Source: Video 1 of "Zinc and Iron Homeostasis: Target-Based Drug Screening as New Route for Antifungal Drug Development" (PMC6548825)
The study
The authors build fluorescent promoter-reporter strains of the fungal pathogen Candida albicans, meant to sense zinc or iron availability, and use them to screen a drug library for compounds that disturb metal homeostasis.

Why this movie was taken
It is part of testing the reporter strains before screening. C. albicans (CaI4 background) carries Zrt2prom-GFP, integrated in the genome: the promoter of the zinc transporter gene ZRT2 drives GFP (green), so green reports activity of this zinc-regulated promoter. Cells were diluted to OD600 0.05 in RPMI, pH 5.6, with 5 μM TPEN, a metal chelator, and kept at room temperature in a 96-well plate. Single panel: transmitted light with GFP overlaid, 20-fold magnification, no scale bar. The methods state one image per hour for 24 h; the file has 16 frames and no printed clock, so the exact hours covered are unsure. No untreated or control-plasmid cells are in this movie.

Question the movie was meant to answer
Does GFP signal from the zinc reporter change over time in chelator-treated cells, and if so, when and in which cells?

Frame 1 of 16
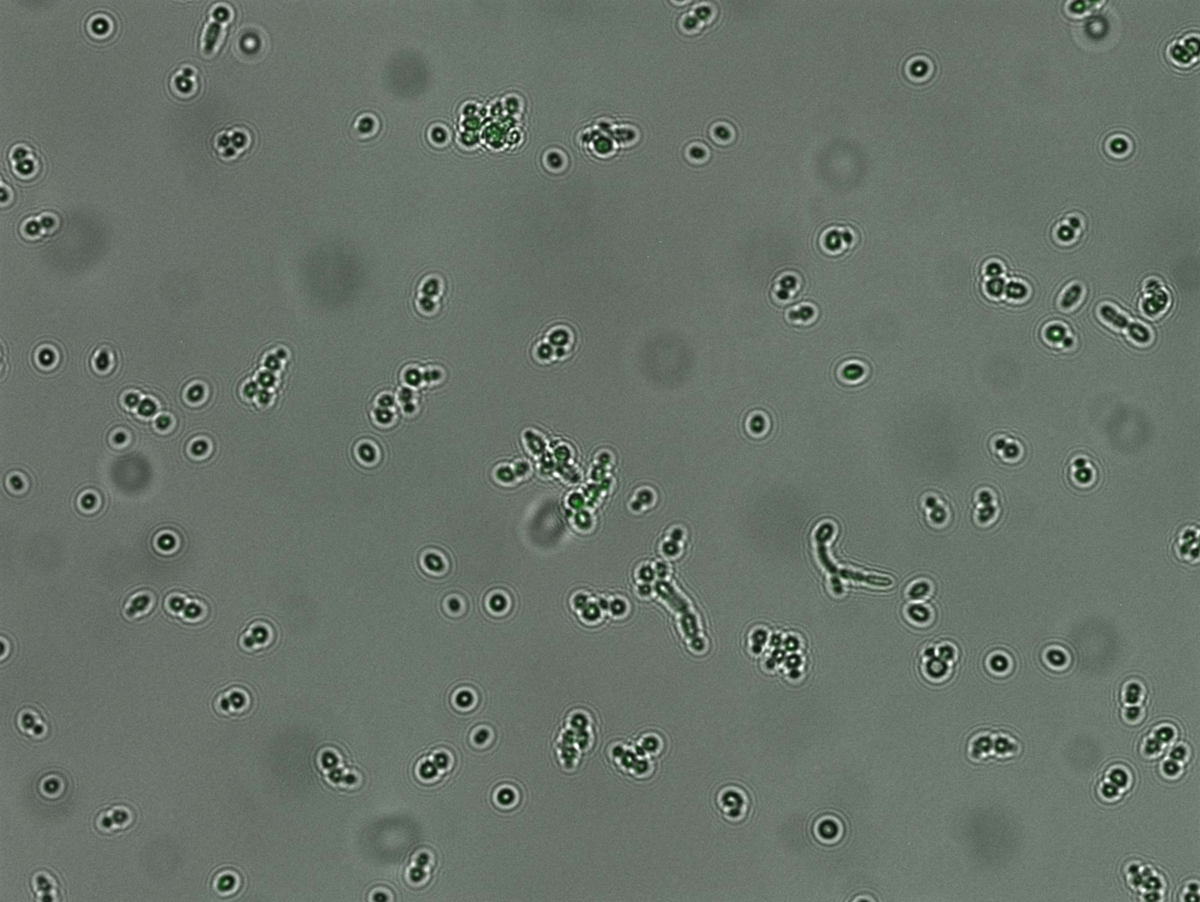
The system is a population of Candida albicans in which each cell carries a genomic ZRT2 promoter driving GFP. Zrt2 is a plasma-membrane zinc importer, known from other work to be important for uptake in acidic conditions such as this pH 5.6 medium. When zinc runs low, the transcription factor Zap1 (also called Csr1) is known to switch on zinc-uptake genes, including ZRT2. TPEN enters cells and binds zinc very tightly, but also binds other metals such as iron, so the experiment asks whether chelation drives this promoter, how fast, and in which cells.

The population is dilute and mostly in yeast form: single ovoid cells, mothers with attached buds, and small clusters, so many cells were in the division cycle or had not yet separated from their daughters. A few are elongated, including a branched filament, probably pseudohyphal or early hyphal cells. GFP is weak and uneven. Most cells show little, while a few single cells and some members of clusters are brighter, so the promoter may be active at a low level in a minority. This could be basal expression, early induction or GFP inherited from preculture; autofluorescence cannot be excluded without a control strain.

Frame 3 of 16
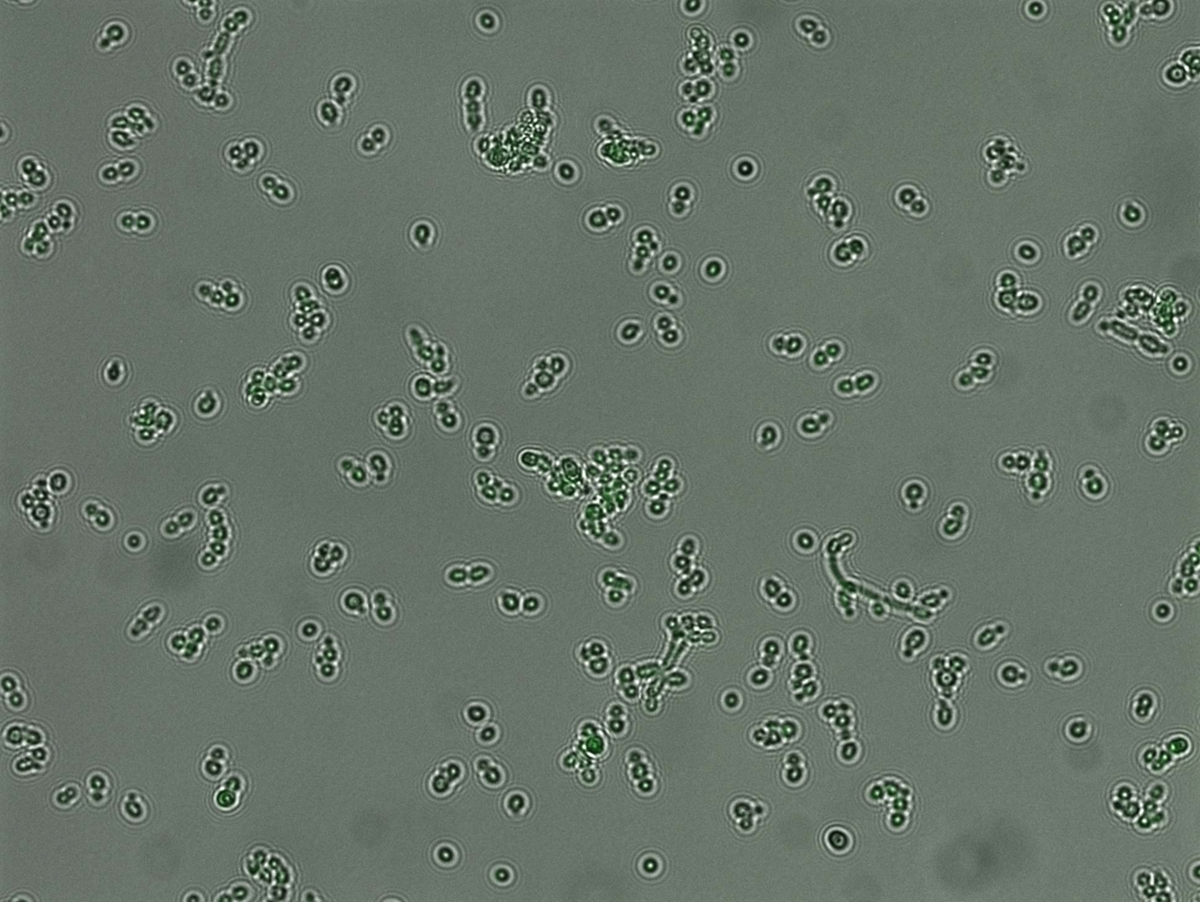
The population is growing despite the chelator. Cells that were single or had one bud are now pairs and small groups, and existing clusters have added buds. Some of the rise in cell number is settling, since cells that were out of focus above the plate have come to rest. The branched filament has lengthened and now carries rounded buds along its side, and the neighbouring elongated chain is budding at both ends, so these filaments are producing yeast-form cells. A few single cells remain unbudded. Probably 5 μM TPEN has not yet exhausted usable zinc, and stored zinc may be supporting these divisions.

GFP is slightly more widespread, mainly in clusters, with a few cells clearly brighter than their neighbours. Division should dilute inherited GFP, so continued signal in growing groups suggests some new ZRT2-promoter activity. The rise is modest, however; overlapping cells add signal and the background has also shifted, so population-wide induction is not yet established.

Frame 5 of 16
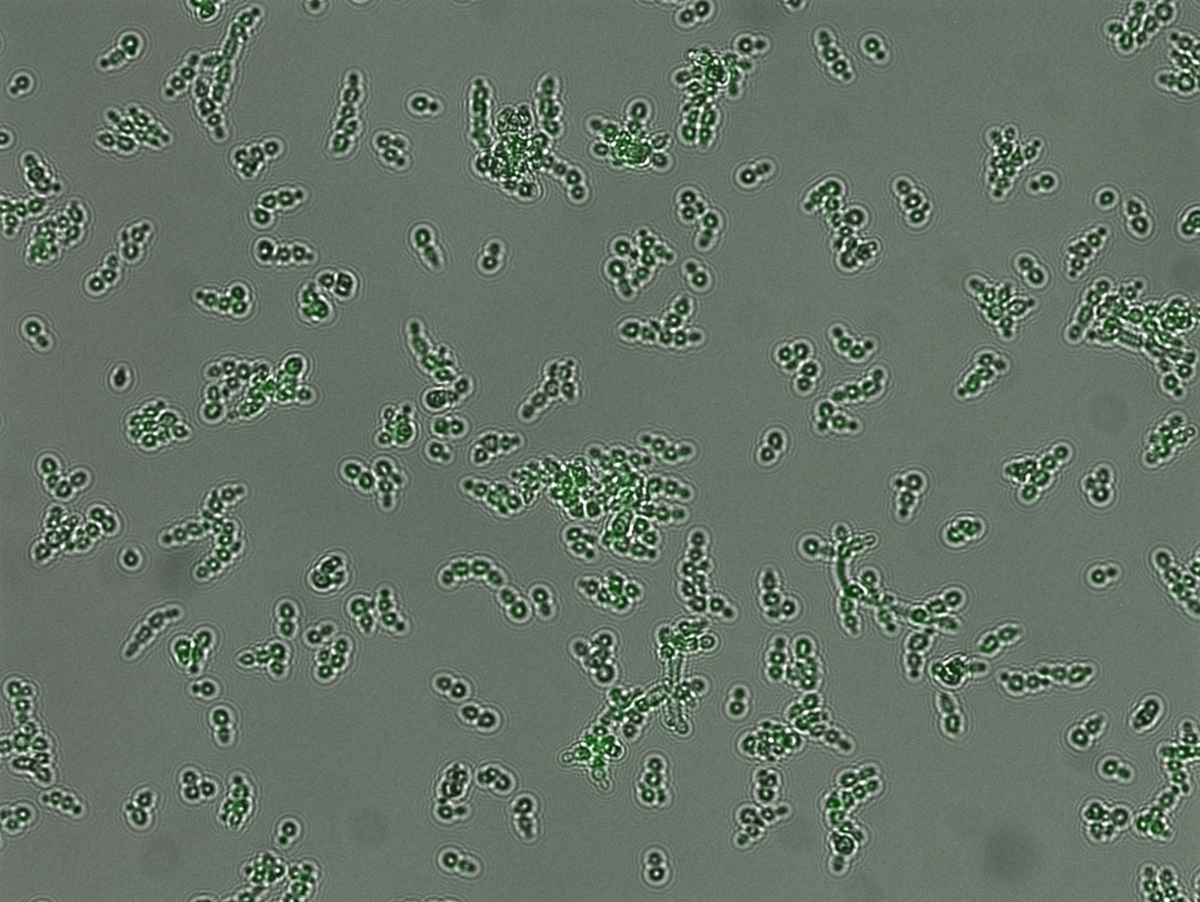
The cells keep dividing, and ZRT2-promoter reporter signal now appears in most growing groups rather than mainly a few bright cells. Many pairs have become chains or branched groups of four or more, and groups cover about half again as much area, probably somewhat less than one doubling overall. Daughters stay attached, and the larger clusters expand outward by budding at their edges. The branched filament adds rounded buds along its side and ends while its shaft lengthens little. Its elongated neighbour behaves differently: it extends side branches of elongated cells as well as rounded buds, so pseudohypha-like growth continues there while yeast-form budding dominates elsewhere. A few small single cells have not budded and may be quiescent or dead.

GFP is still modest but rises in tracked small groups even as they grow, which inheritance alone would not explain and which strengthens the case for new synthesis. Probably each division shares a limited zinc store among more cells while TPEN restricts resupply, relieving the block on Zap1. Neighbours still differ in brightness, perhaps because their zinc reserves differ. Overlap exaggerates the signal in dense clusters, but small flat chains also show it.

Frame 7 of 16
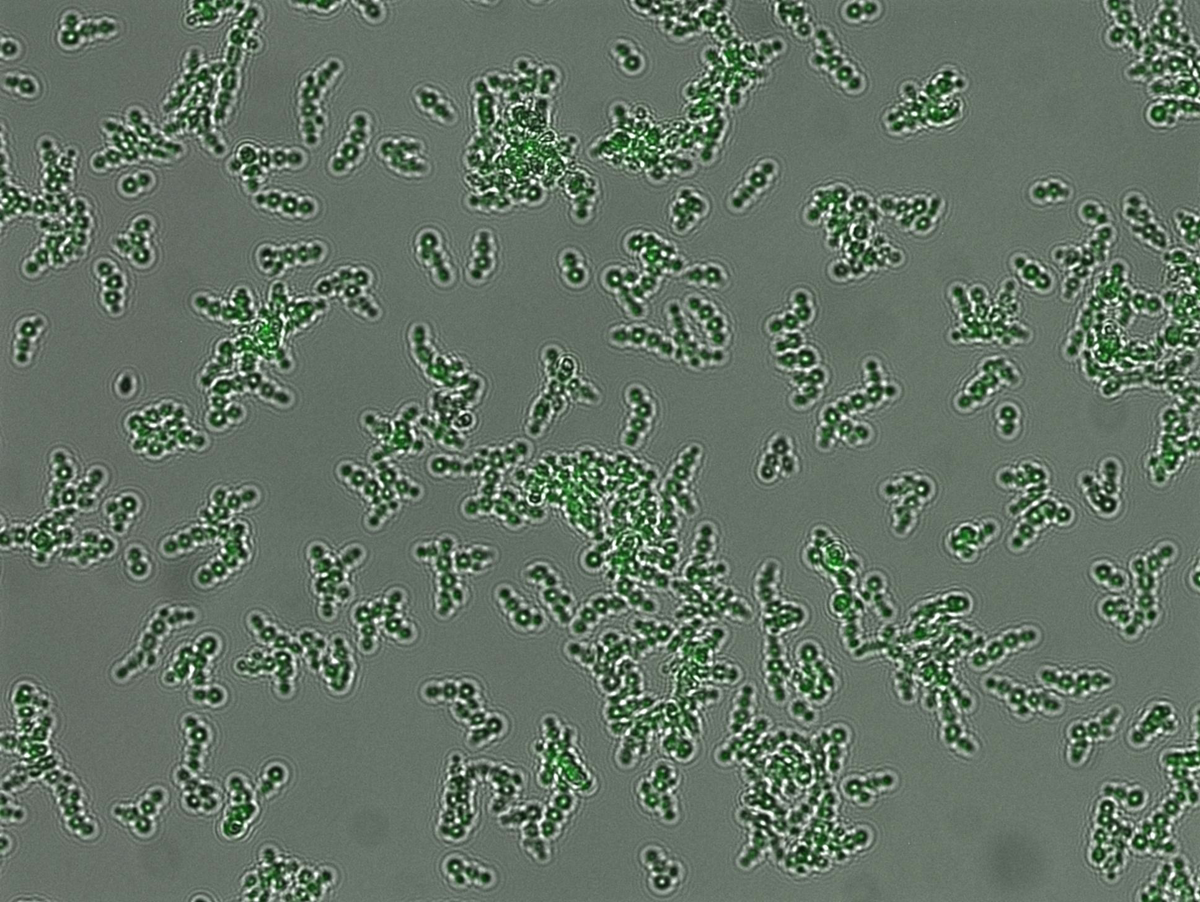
The cells are still completing division cycles while reporter signal stays up, so zinc limitation, if it has begun, is not yet stopping growth. Many pairs have become groups of three or four and short chains have branched; tracked groups cover about 1.6 times their earlier area, again somewhat less than a full doubling. Daughters remain attached, and neighbouring groups now touch and merge. Some small cells I suggested might be quiescent or dead were only delayed, because they now carry buds; one dark, shrunken cell still shows neither bud nor GFP and is probably dead. Most new growth is rounded, although the elongated chain next to the central cluster extended further elongated branches toward a neighbouring group before buds hid much of it. Acidic medium and room temperature are known to disfavour hyphae, which fits how rare this is.

GFP is modestly stronger and present in most groups, including thin chains where overlap adds little. Holding or raising it through another round of growth requires continued synthesis, consistent with ongoing ZRT2-promoter activity. Bright and dim relatives still share clusters, so the response remains graded and uneven. A focus shift that darkens cell bodies may exaggerate the increase, and without untreated cells TPEN cannot be separated from growth-driven zinc depletion.

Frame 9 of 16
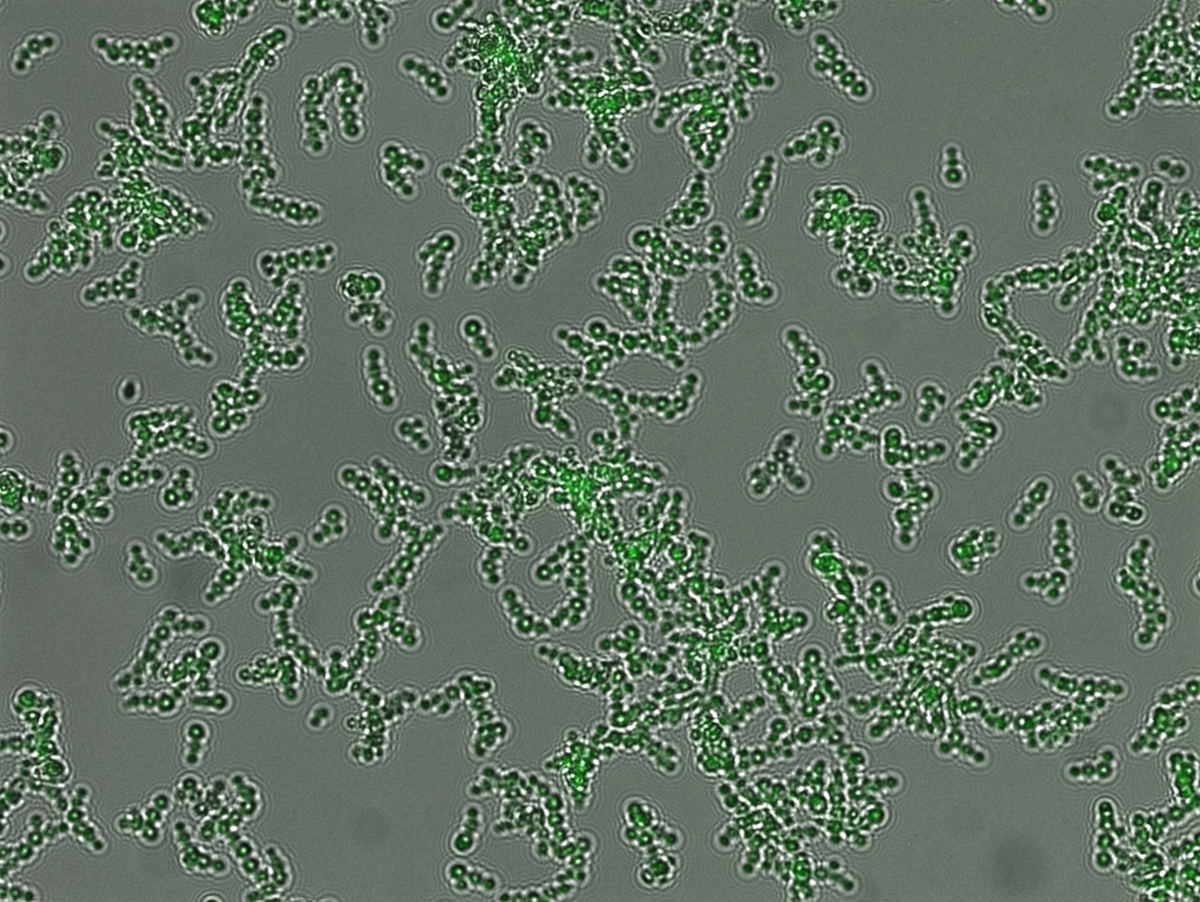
Growth continues, but probably more slowly and less evenly than before. Many groups gained only a cell or two: some short chains are nearly unchanged, while others have clearly added buds. Dwindling usable zinc could delay division, but so could depletion of other nutrients or chelation of iron. Much of the new crowding comes from movement: whole groups shift, and thick clumps slump and spread into flatter, ring-like or branched sheets that touch neighbours. The colonies are therefore held together by unseparated daughters but only loosely attached to the plate. New cells remain rounded, with no clear hyphal outgrowth.

ZRT2-promoter reporter signal is now slightly stronger and present in nearly every group, including small flat chains. Slower division would let stable GFP accumulate, so this gain need not mean a higher promoter rate. The brightest patches lie in piled-up clumps, where overlap adds signal, yet some single rounded cells stay brighter than their relatives. The shrunken cell still shows neither GFP nor growth, supporting its being dead.

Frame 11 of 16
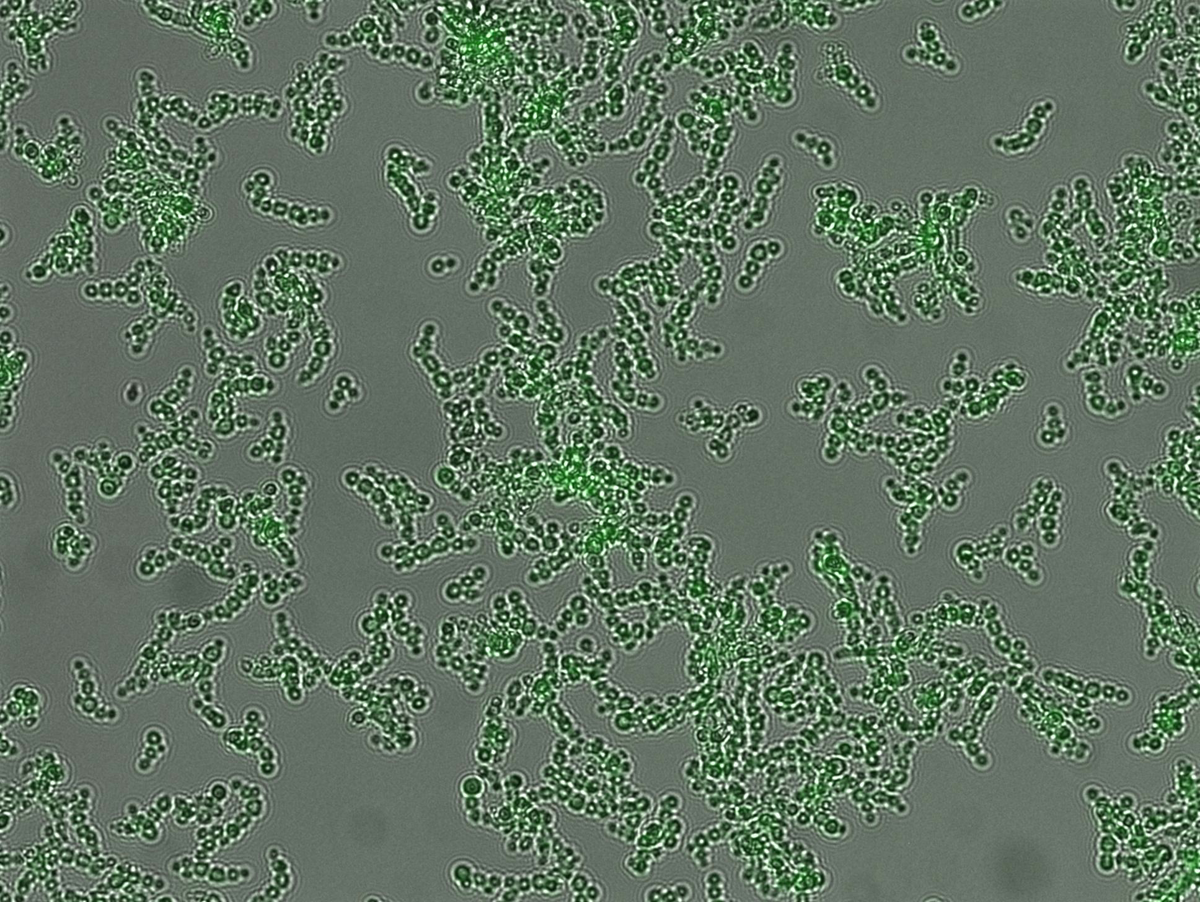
The population is still growing, by roughly a fifth in cell number, but aggregation now changes the scene more than division does. Many small free groups have shifted and joined larger ones, leaving wider open gaps. Some flat chains gained few cells, while some larger groups thickened clearly, so the slowdown remains uneven. Drift probably brings the loosely attached groups into contact; whether adhesins then hold them is unknown. New cells remain rounded.

ZRT2-promoter reporter signal persists in most groups, but is not clearly higher per cell in the flat chains. The brightest patches are again piled-up clumps, where overlap adds signal. Probably GFP synthesis now roughly balances dilution by the remaining divisions, giving a plateau rather than a second induction step, although focus also changed.

A few rounded cells, including one at the edge of the central cluster, look larger than their neighbours and also carry more GFP. A thicker cell sends more light along the viewing axis, so this need not mean a stronger promoter. In other work, zinc-starved C. albicans yeast enlarge into adhesive "Goliath" cells within a day (PMC5694484), but these few could be ordinary large mothers. The presumed dead cell remains shrunken and unbudded.

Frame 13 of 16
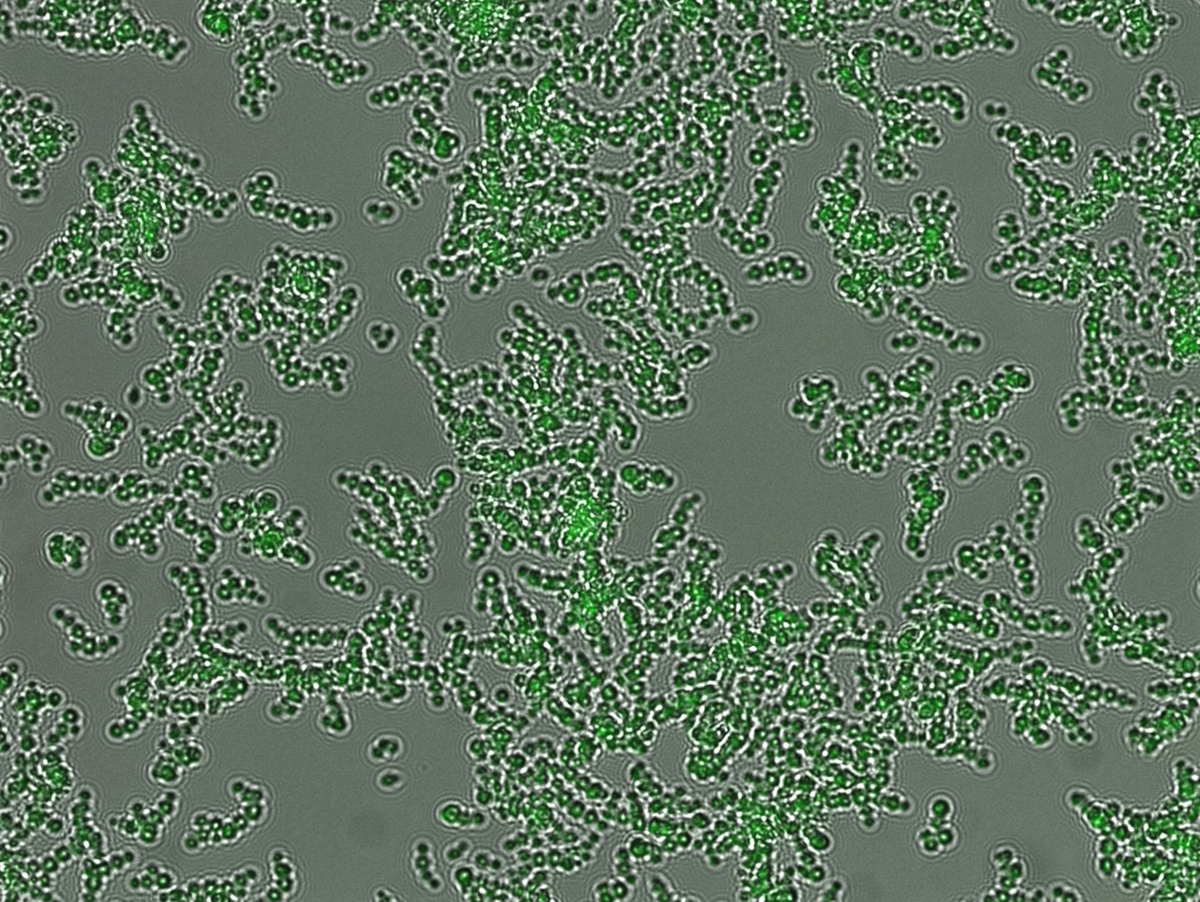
The reporter signal is creeping up again while division continues slowly, adding about a fifth more cells over the interval. ZRT2-promoter GFP now fills more individual cells, including those in flat chains and small groups where overlap adds little. The focus shift that darkens cell bodies came early in the interval, and signal still rose by roughly a tenth afterwards in cells of every size, so focus alone probably does not explain it. This weakens my earlier plateau reading and fits GFP synthesis continuing as dilution by division falls; a higher promoter rate is possible but not required. Brightness still differs between neighbours.

One isolated chain kept nearly the same cells and shape throughout, whereas larger groups look fuller through some budding and much merging. Contacts are also lost: branches have come away from their groups, leaving short free chains, so attachments between cells can break. This argues against uniformly strong adhesion.

The large cell at the edge of the central cluster looks somewhat larger than before and is among the brightest single cells, so it is clearly alive and making or keeping GFP. Such large cells remain only a few per cent of the population, with no general enlargement to indicate a Goliath response. New growth is still yeast-form, and the shrunken cell is unchanged.

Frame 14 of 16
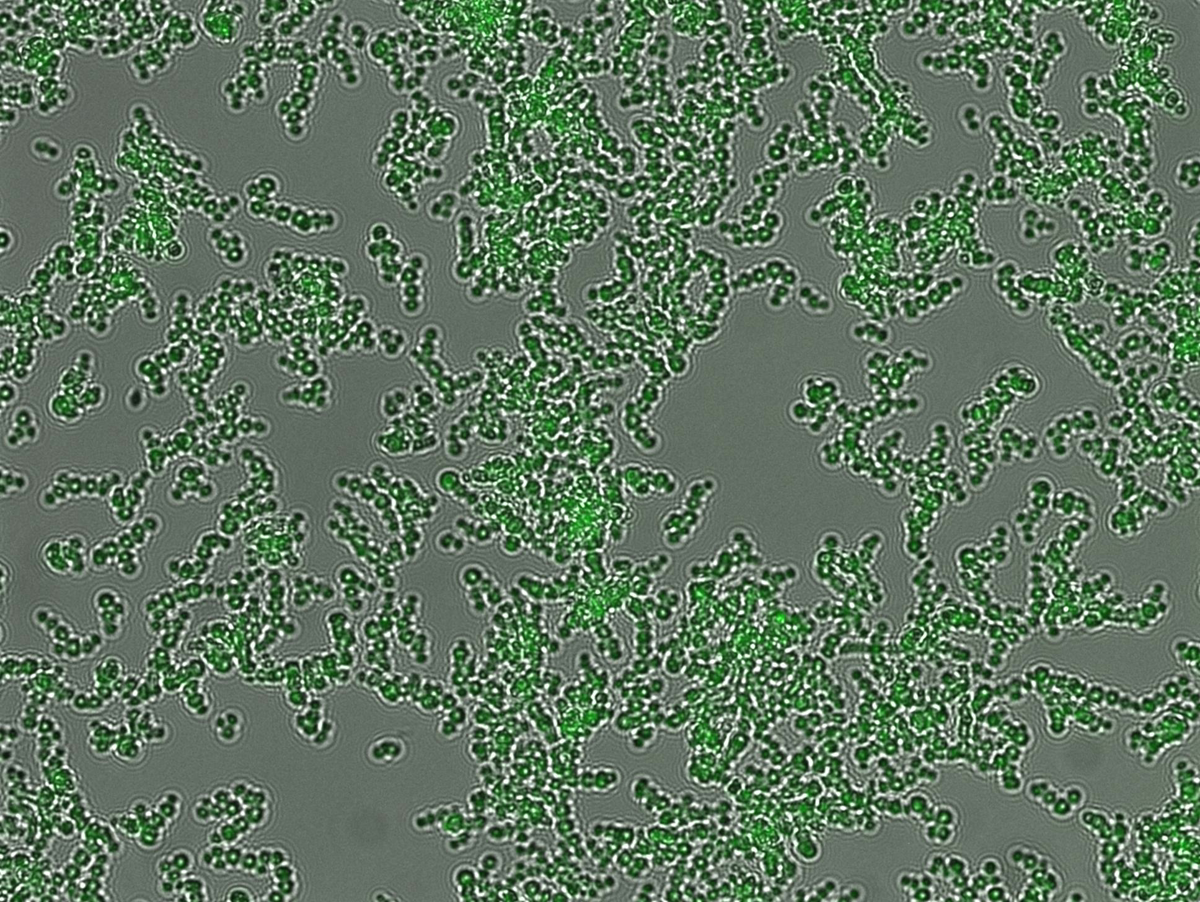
Over this single interval the population reorganises much more than it divides, and ZRT2-promoter reporter output stays about level. An isolated chain keeps essentially the same cells and shape, so little growth shows there, whereas nearby groups rotate, touch and come apart. Beside the large open gap, one branched group swings its arms and joins the short clump below it, and a free chain probably ends up against the bright cluster above, leaving a few cells behind. Gentle fluid movement probably drives this, acting on cells held to the plate only weakly; active motility is not expected in this yeast.

Part of that bright cluster looks dimmer as its cells rearrange, which supports overlap, rather than extra promoter activity, as the source of many bright patches. Flat chains keep their GFP without a clear further gain, so the slow rise I described is not visibly extended here. New cells remain rounded, and the presumed dead cell is unchanged.

